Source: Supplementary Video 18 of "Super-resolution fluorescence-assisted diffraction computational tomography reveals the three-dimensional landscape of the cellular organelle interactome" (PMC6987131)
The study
The authors build a microscope that combines label-free optical diffraction tomography (ODT), which maps refractive index in 3D, with super-resolution fluorescence imaging (Hessian SIM), and use it to follow organelles in living cells, mainly COS-7.

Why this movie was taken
It belongs to a set following dark, vacuole-like vesicles, which the authors call dark-vacuole bodies (DBs), over time in live cells. This is a single ODT panel with no fluorescent label, a small region about 5 µm wide, apparently one Z plane; the cell is most likely COS-7, though the legend for this panel does not say so. Grey level shows refractive index difference (Δn, -0.013 black to 0.027 white): DBs are darker than the cytosol. Bright structures are not identified in this movie. Clock in min:s, 00:00 to 04:05, one frame about every 5 s. Scale bar 1 µm.

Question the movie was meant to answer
How do dark-vacuole bodies behave over a few minutes in a living cell, in position, shape, size and relation to their neighbours?

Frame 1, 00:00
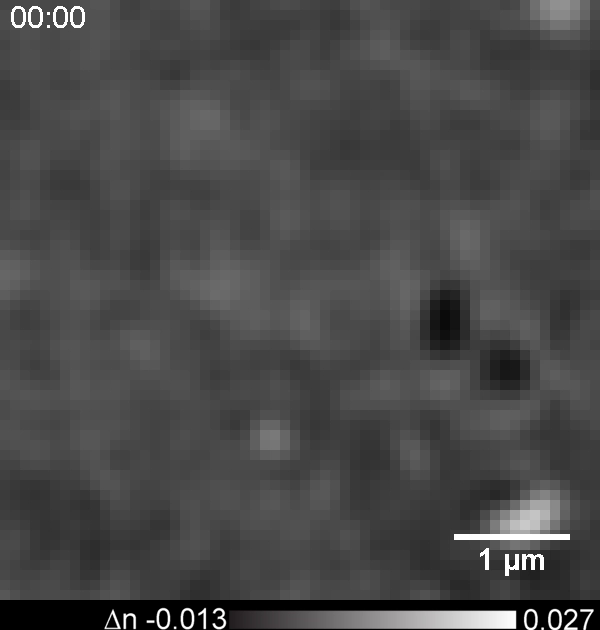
The cell holds two dark-vacuole bodies here, vesicles whose lumen has a lower refractive index than the cytosol. Refractive index mostly follows the concentration of protein and lipid, so each is probably a membrane-bound droplet of dilute, watery fluid, in contrast to dense organelles such as lipid droplets or lysosomes. Vesicles like these could arise by fluid uptake at the cell surface or by swelling of endosomal compartments; without a label, this movie cannot tell which. In other cells, such compartments are carried along microtubules by motors, held at contacts with neighbouring organelles, and resized by fusion, fission and water or ion flux. The recording asks which of these behaviours show over four minutes.

At the start, the two bodies sit as separate neighbours, about 0.7 µm apart centre to centre, with a thin strip of denser cytoplasm between them. One is elongated, roughly 0.4 by 0.6 µm, and has the darker lumen; the other is rounder, about 0.4 µm. The elongation could mean deformation by neighbours or pulling, but at this size it is only a few pixels. A dense, unidentified body lies over a micrometre away from the pair, and a smaller one farther off. The surrounding cytoplasm is finely mottled, and one frame cannot show whether anything is moving.

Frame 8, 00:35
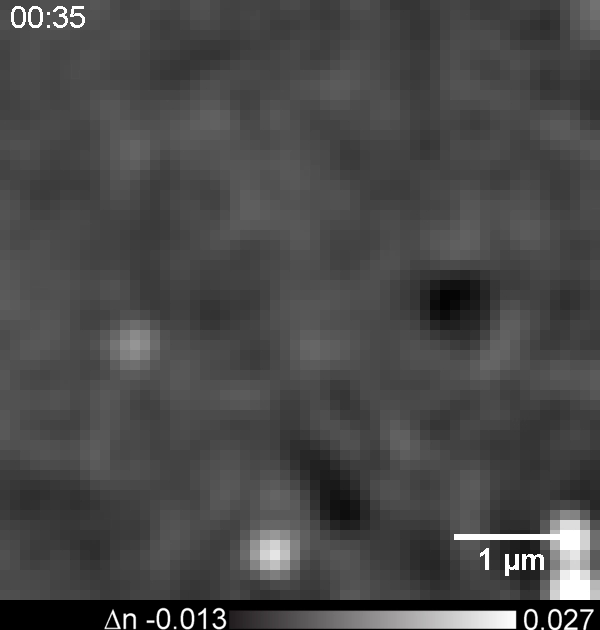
The two dark-vacuole bodies have probably fused. They touch at 00:05, and by 00:10 there is one larger, dark-lumened body that stays single through 00:35. Its diameter of just under 0.6 µm is at least what the pooled volume predicts (about 0.5 µm); the excess is about one image element, so it could mean swelling, or only that the pair sat off-centre in the plane when its lumens looked paler. One body passing over the other or leaving the plane could mimic a merger, but 25 s without a second body reappearing favours fusion. In other cells, SNAREs and tethers drive endosomal fusion (PMC4860415), and membrane tension then rounds the product. Here the shape varies: broad at 00:20, round at 00:25, then less regular, while the body wanders back and forth by a few tenths of a micrometre rather than travelling steadily.

A second pair of smaller dark bodies becomes clear by 00:20, closes from about 1.3 to 0.7 µm, and by 00:35 forms one elongated profile. That shows contact or early fusion, still unresolved. Dense bodies also move by around a micrometre, so the cytoplasm is mobile.

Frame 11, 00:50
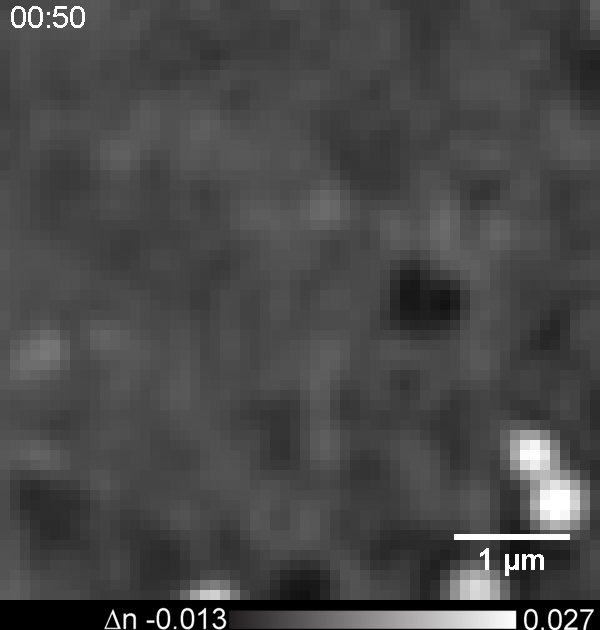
The second dark-vacuole pair has probably finished merging. Its elongated profile becomes one compact, darker body a little under 0.5 µm across by 00:40, as expected if membrane tension rounds a newly fused vesicle. One partner leaving the plane, or an elongated vesicle turning end-on, would look similar.

This smaller body then travels away from the larger one, about 0.3 µm by 00:45 and a further 0.5 µm by 00:50, reaching the edge of the region. A dense body moves roughly alongside it, staying 0.8 to 0.9 µm away. Meanwhile, a pair of dense bodies moves in a broadly opposite direction. Whole-cell drift cannot explain both, so local flow or motor transport along microtubules is more likely.

The larger body shifts about 0.25 µm by 00:40, then hardly moves, suggesting confinement by tethers or neighbours. It stays single at about 0.6 µm, which strengthens the case for the first fusion. Its outline still changes between frames without a clear change in size, so it is deforming more than swelling.

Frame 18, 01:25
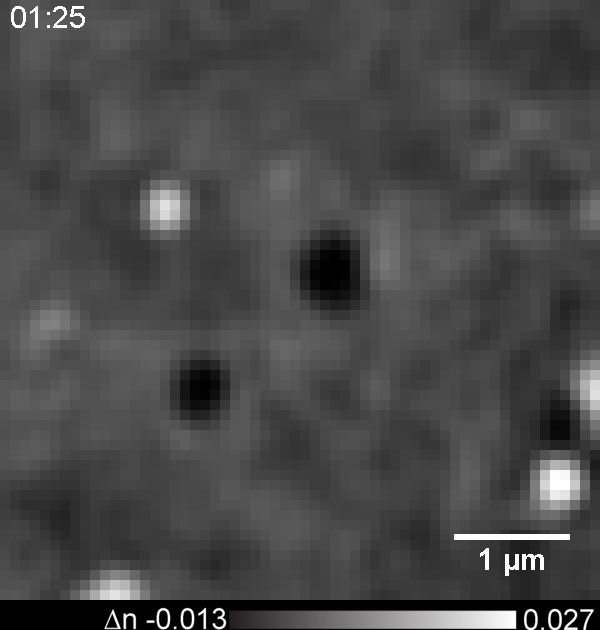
The smaller dark-vacuole body reverses and comes back toward the larger one, ending about 1.9 µm from where it was at 00:50. Their separation falls from about 2.7 to 1.4 µm by 01:15, widens to 1.8 and is 1.5 µm at 01:25, so they approach unevenly without touching. Between 01:00 and 01:10 both bodies and a dense one all shift 0.6 to 1 µm in roughly the same direction. The fine cytoplasmic texture shows no matching shift, so a local stream or shared cytoskeletal pull is likelier than drift of the whole cell. Their later steps differ, so each also moves independently, perhaps through motors or local cytoskeletal forces.

The larger body also jumps about 0.8 µm, so its earlier confinement was only temporary. It goes from lobed to round, elongates at 01:15, and is still slightly elongated at 01:25, as a soft, deformable vesicle could. Both lumens darken, through dilution or better centring in the plane.

By 01:15 a small dark spot adjoins a dense body. It is obscure at 01:20 and clear again at 01:25, possibly another vesicle in contact or a reconstruction artefact.

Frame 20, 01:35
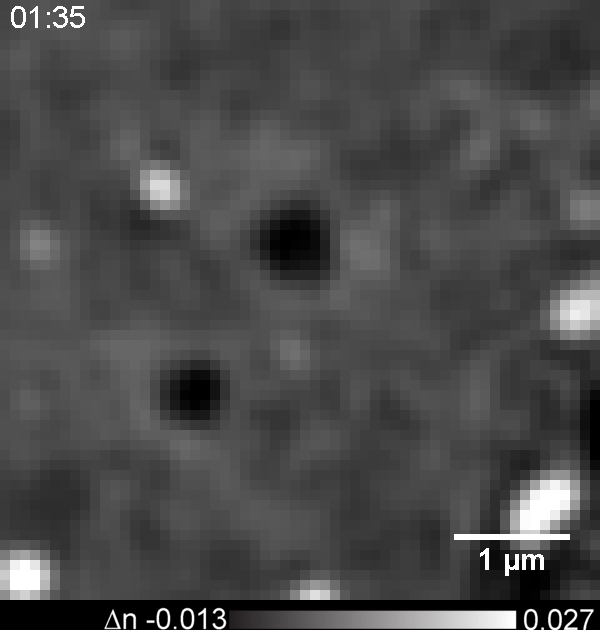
The larger dark-vacuole body moves much more than its smaller neighbour, so the cytoplasm is not carrying both together this time. The larger one shifts about 0.1 µm by 01:30, then about 0.35 µm by 01:35, while the smaller one moves less than 0.1 µm in total, probably held by tethers or crowding. They stay about 1.5 µm apart, so their approach has paused. Both lumens remain dark. The larger body goes from slightly elongated to rounder and broader, without a clear lasting change in size.

Dense bodies are more active. Two lie about 0.7 µm apart at 01:30; by 01:35 a single elongated profile lies between their former positions, along the line that joined them. They have probably come into contact, though one leaving the plane is possible and fusion cannot be claimed.

The small dark patches beside these dense bodies change position from frame to frame and cannot be followed as one vesicle, so they may be reconstruction fringes. At 01:35, however, a dark strip about 0.6 µm long appears at the very edge of the region, as dark as a vesicle lumen and too long and dark for the fringe of one dense body, so another dark-vacuole body may lie just outside.

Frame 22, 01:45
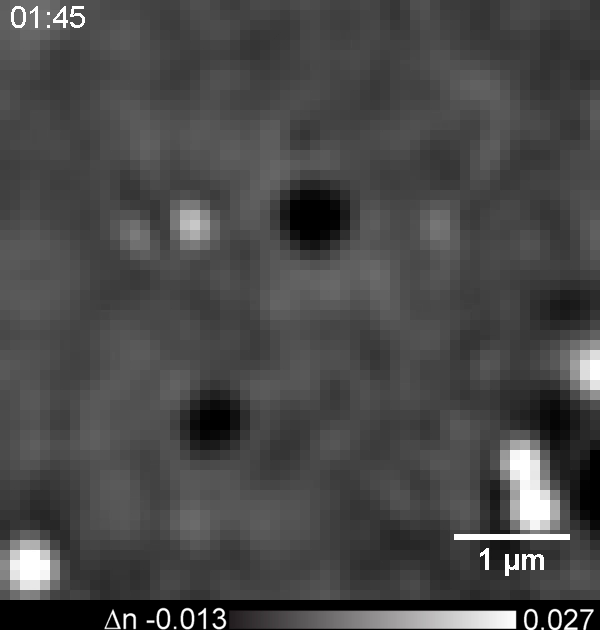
The two dark-vacuole bodies separate again, so their earlier approach has not led to contact. Each moves by less than 0.1 µm up to 01:40. In the next 5 s the smaller moves about 0.25 µm and the larger about 0.2 µm, widening the gap from about 1.6 to 2.0 µm. They share a sideways shift, as in drift or flow, but move in opposite directions along the line between them, so something local also acts, perhaps motors or cytoskeletal forces. If the smaller body was held, the hold was brief. The larger body becomes rounder and darker but stays about 0.6 µm across, consistent with relaxation or better centring in the plane.

The joined dense bodies swing by roughly 60° and show a waist by 01:45. This favours two bodies turning while in contact over complete fusion, though one constricted organelle is possible. Beyond them, the dark strip at the edge fades at 01:40 and is back at 01:45, about 0.7 µm long, as a vesicle hovering at the border would look. Near the larger vesicle, a faint dense body closes on a brighter one, from about 1.2 to 0.5 µm, without touching.

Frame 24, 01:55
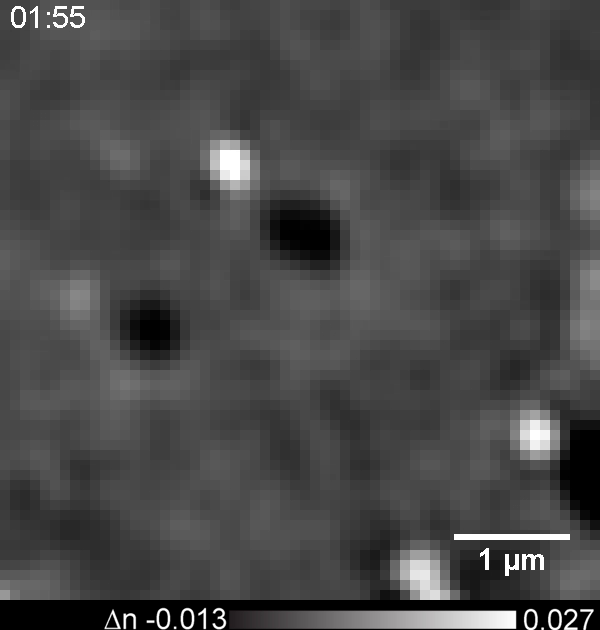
The smaller dark-vacuole body makes a fast run while the larger one barely moves, about 0.1 µm per step. The smaller shifts about 0.3 µm toward its neighbour by 01:50, then about 0.95 µm by 01:55. That second step mostly carries it around the larger body, so their separation falls from 2.0 to 1.6 µm, then holds. Uniform drift cannot explain this; motor transport or local flow probably does.

A dense body nears the larger vesicle by 01:50, about 0.7 µm centre to centre, then backs off slightly. By 01:55 the vesicle is elongated toward it, perhaps pulled through a tether, although it has changed shape alone before.

The joined dense bodies turn again, then two lie about 1.6 µm apart. If these are the same pair, they were touching, not fused. The dark region at the edge persists, and by 01:55 it is about 0.9 µm long with a curved inner margin, so a third vesicle entering there is now the best reading.

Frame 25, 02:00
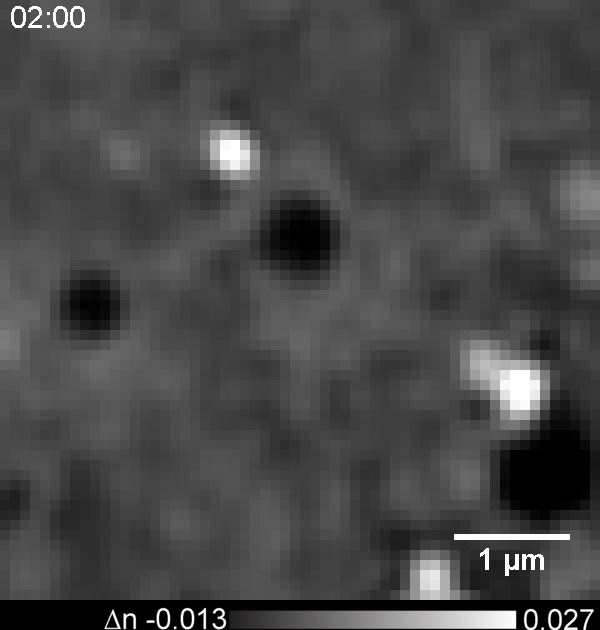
A third dark-vacuole body has now moved almost fully into the region, settling that the dark area at the edge was a real vesicle rather than an artefact. Its inner edge advances about 0.5 µm in 5 s, revealing a lumen about 0.8 µm across, larger than either of the other two. It tapers toward a dense body that itself shifts about 0.4 µm and remains next to it. They may be in contact, or the vesicle may be deformed by pulling or crowding. A fainter dense body now adjoins the bright one, but where it came from is unclear.

The smaller dark-vacuole body moves about 0.55 µm away from the larger one, widening their separation to 1.9 µm. The larger one barely shifts, so uniform drift again fails to explain the motion; local flow or motors remain likely. It also rounds up while its dense neighbour stays roughly 0.9 µm away, consistent with a soft vesicle relaxing and giving no added support to a pulling tether.

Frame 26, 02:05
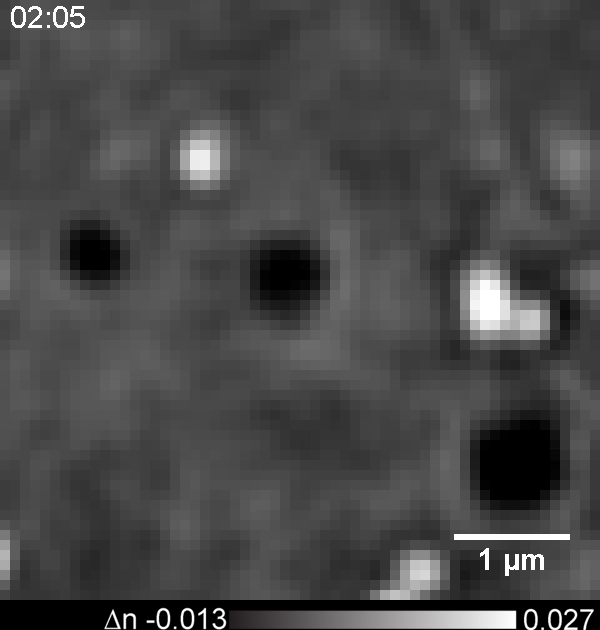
The third dark-vacuole body parts from its dense neighbours and rounds up. It is now fully in view as a nearly circular vesicle, still about 0.8 µm across. The dense pair has moved off, leaving roughly 0.5 µm of cytoplasm between them. The taper toward the dense body disappears as they part, so it was probably a reversible deformation by contact, pulling or crowding, and membrane tension then restored the round shape. Any contact was brief, and there was no sign of fusion.

The dense bodies stay side by side, but the fainter one now lies on the opposite side of the brighter. Either the pair swung around by about half a turn, or it shifted roughly 0.5 µm together while the two exchanged brightness by changing depth.

The two older vesicles move in nearly opposite directions, the smaller by about 0.45 µm and the larger by 0.35 µm, which rules out uniform drift and fits local flow or motors. Their separation falls to about 1.7 µm. The larger one's dense neighbour moves away to about 1.25 µm, which further weakens the idea of a tether.

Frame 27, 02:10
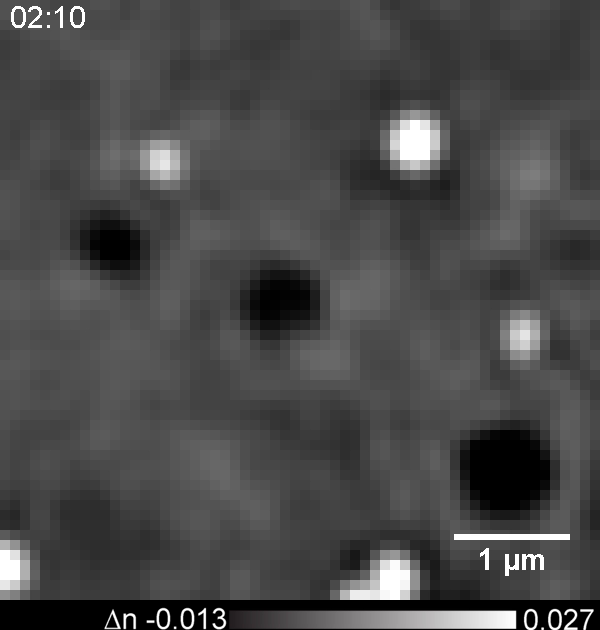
The dense pair comes apart: one member apparently makes a fast run while the other stays put. The fainter body shifts only about 0.15 µm, but a bright body now lies about 1.5 µm from where its partner was, at least 0.3 µm/s if it is the same one. In other cells, microtubule motors readily reach such speeds, so motor transport is likely, though one body leaving the plane as another entered would look similar. If the identities hold, the two were only in contact and had not fused.

The third dark-vacuole body moves just 0.1 µm and stays round, about 0.8 µm across, so its relaxed shape persists with no dense body touching it. The two older vesicles move about 0.2 µm each and end roughly 1.55 µm apart, while their outlines become less regular. Their dense neighbour moves away from the larger one and to about 0.85 µm from the smaller, which is an approach without contact.

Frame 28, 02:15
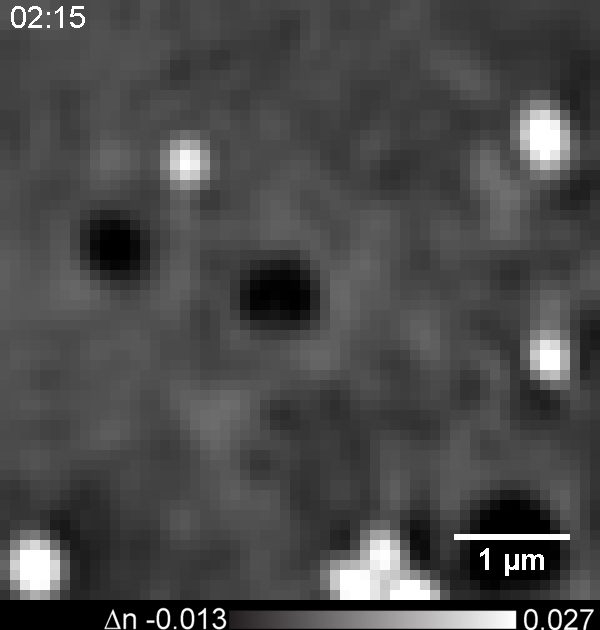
The third dark-vacuole body now moves on its own, by about 0.6 µm, toward a different edge of the region from the one it entered by, while the two older ones shift less than 0.1 µm and stay 1.5 µm apart. Its visible upper rim stays smoothly curved, so it travels without obvious stretching, although the scale bar hides its lower part. Motors or local flow could carry it, but whole-cell drift cannot.

The fast dense body, if it is the same one, covers another 1.1 µm, about 0.2 µm/s, but after turning sharply. In other cells, organelles can make such turns by switching microtubules, but exchange of bodies through the plane remains possible. Its former partner moves only about 0.3 µm, keeping them apart.

Three other dense bodies, including that partner, shift 0.2 to 0.3 µm in a similar direction past the nearly still older vesicles, so the two kinds of organelle are not simply moving together. A dense cluster at the edge now shows three lobes, probably separate bodies in contact.

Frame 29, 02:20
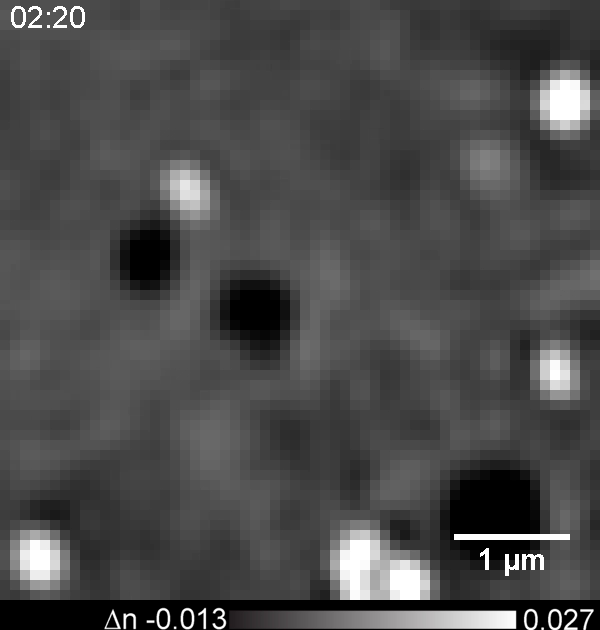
The two older dark-vacuole bodies move toward each other, and their separation drops from about 1.5 to 1.05 µm, the closest they have been since the smaller one returned. The smaller moves about 0.3 µm and the larger about 0.25 µm in nearly opposite directions, so local forces or flow, not drift, bring them together. A strip of cytoplasm roughly 0.4 µm wide still separates them, so this is approach without contact. The larger gains a small lobe on one side, another reversible-looking deformation of a soft vesicle.

Their dense neighbour also closes on the smaller vesicle, to about 0.7 µm centre to centre, so their margins almost touch. Contact is possible, but one frame cannot show attachment.

The third vesicle reverses and comes back about 0.25 µm, still round and 0.8 µm across, so its last run was not sustained outward transport. The dense cluster now shows two bodies with a faint boundary between them, which supports contact over fusion; the third lobe may have left the plane or be aligned with one of them.

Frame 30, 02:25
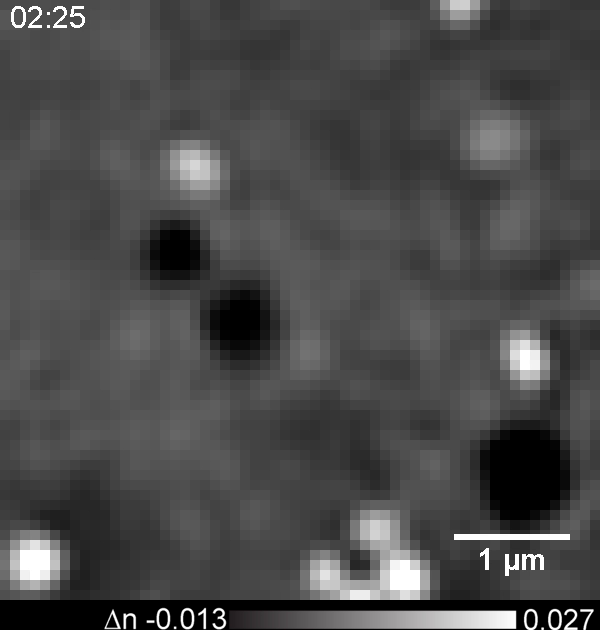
The two older dark-vacuole bodies keep closing on each other, their separation falling from about 1.05 to 0.8 µm. The smaller again moves more (0.25 µm against 0.15 µm), and only a dim strip of cytoplasm, about 0.2 µm wide, remains. At this resolution that could include tethering, but they have not fused. The larger has lost its side lobe, so that deformation was reversible. The dense neighbour and the smaller vesicle now show a clearer gap, so nothing supports attachment.

The third vesicle moves about 0.4 µm and its lower margin comes into view, confirming a rounded body about 0.8 µm across. A dense body approaches to about 1 µm centre to centre, without contact.

The dense cluster opens into three or four bodies around a dark spot, favouring contact over fusion; the spot may be a tiny vesicle or a reconstruction artefact. The bright body far from the pair disappears while another appears about 1.2 µm away, either another fast run or an exchange through the plane.

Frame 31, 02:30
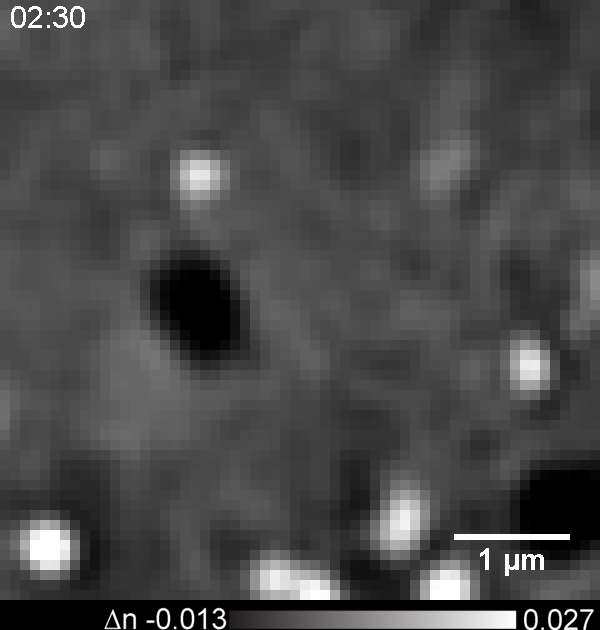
The two older dark-vacuole bodies have probably begun to fuse. Where two lumens sat 0.8 µm apart 5 s ago, one elongated lumen, about 1.0 by 0.65 µm, now lies within 0.2 µm of their former midpoint, with its long axis roughly along the line that joined them. No cytoplasmic strip or waist remains, and its volume is about that of the two pooled, or up to a third more, within the uncertainty of so few pixels. Tight docking, with membranes too thin to resolve, could look the same, as could one body overlapping the other in depth. If the lumens have joined, membrane tension should round the product. The dense neighbour moves less than 0.1 µm and keeps its distance, so it shows no sign of taking part.

The third vesicle moves roughly 0.4 µm toward the edge, where a sliver of it is cut off, while the dense body near it shifts only 0.1 µm, arguging against a firm tether.

The dense cluster spreads into separated bodies and the dark spot is no longer enclosed. That strengthens temporary contact over fusion and makes a tiny vesicle there less likely.

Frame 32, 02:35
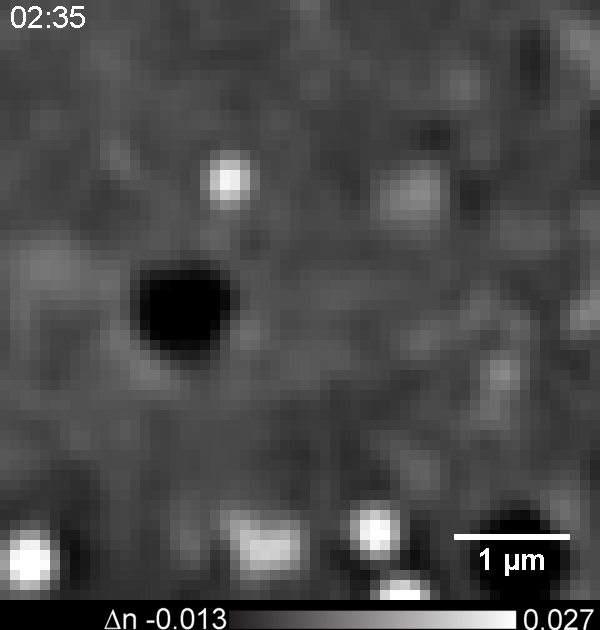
The newly joined dark-vacuole body is rounding up, the response expected if the two lumens have fused and membrane tension is pulling the shared membrane toward a sphere. Its profile shortens from about 1.0 by 0.65 µm to roughly 0.8 by 0.8 µm, with one side still flattened, and its centre moves only about 0.1 µm. No second lumen reappears, and the volume is roughly conserved between these two frames, so docking looks less likely, although overlap in depth remains possible. The dense neighbour shifts about 0.25 µm the opposite way and stays about 1.2 µm off, again showing no attachment.

The third vesicle, still near 0.8 µm across, swings about 0.5 µm from one edge of the region to the adjacent one, so it stays partly cut off. Three dense bodies near it shift 0.2 to 0.4 µm with a similar sideways component, suggesting a shared local flow, not whole-cell drift. A dense body that had been near the third vesicle dims sharply, probably by leaving the plane.

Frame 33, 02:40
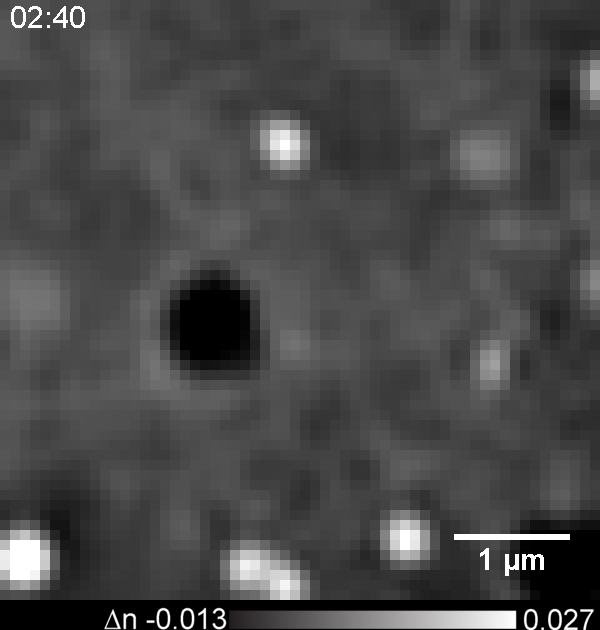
The product of the apparent fusion keeps rounding: the flattened side seen at 02:35 is gone, leaving a single, nearly round lumen about 0.8 µm across with a slight taper on one side. No second body has reappeared after 10 s, which favours fusion and relaxation by membrane tension over docking, although overlap in depth is not fully excluded. The vesicle also shifts about 0.3 µm as one unit.

Two dense bodies on the same side of it move in parallel by about 0.55 and 0.7 µm, while bodies farther off shift 0.3 µm or less in various directions. A local stream or shared cytoskeletal movement is therefore more likely than whole-cell drift. The nearer one ends about 1.65 µm from the fused vesicle, so nothing suggests it is tethered there.

The third vesicle reverses once more, moving outward by roughly 0.4 µm. Near that edge, a broad dense profile resolves into two lobes about 0.35 µm apart, consistent with separate bodies in contact.

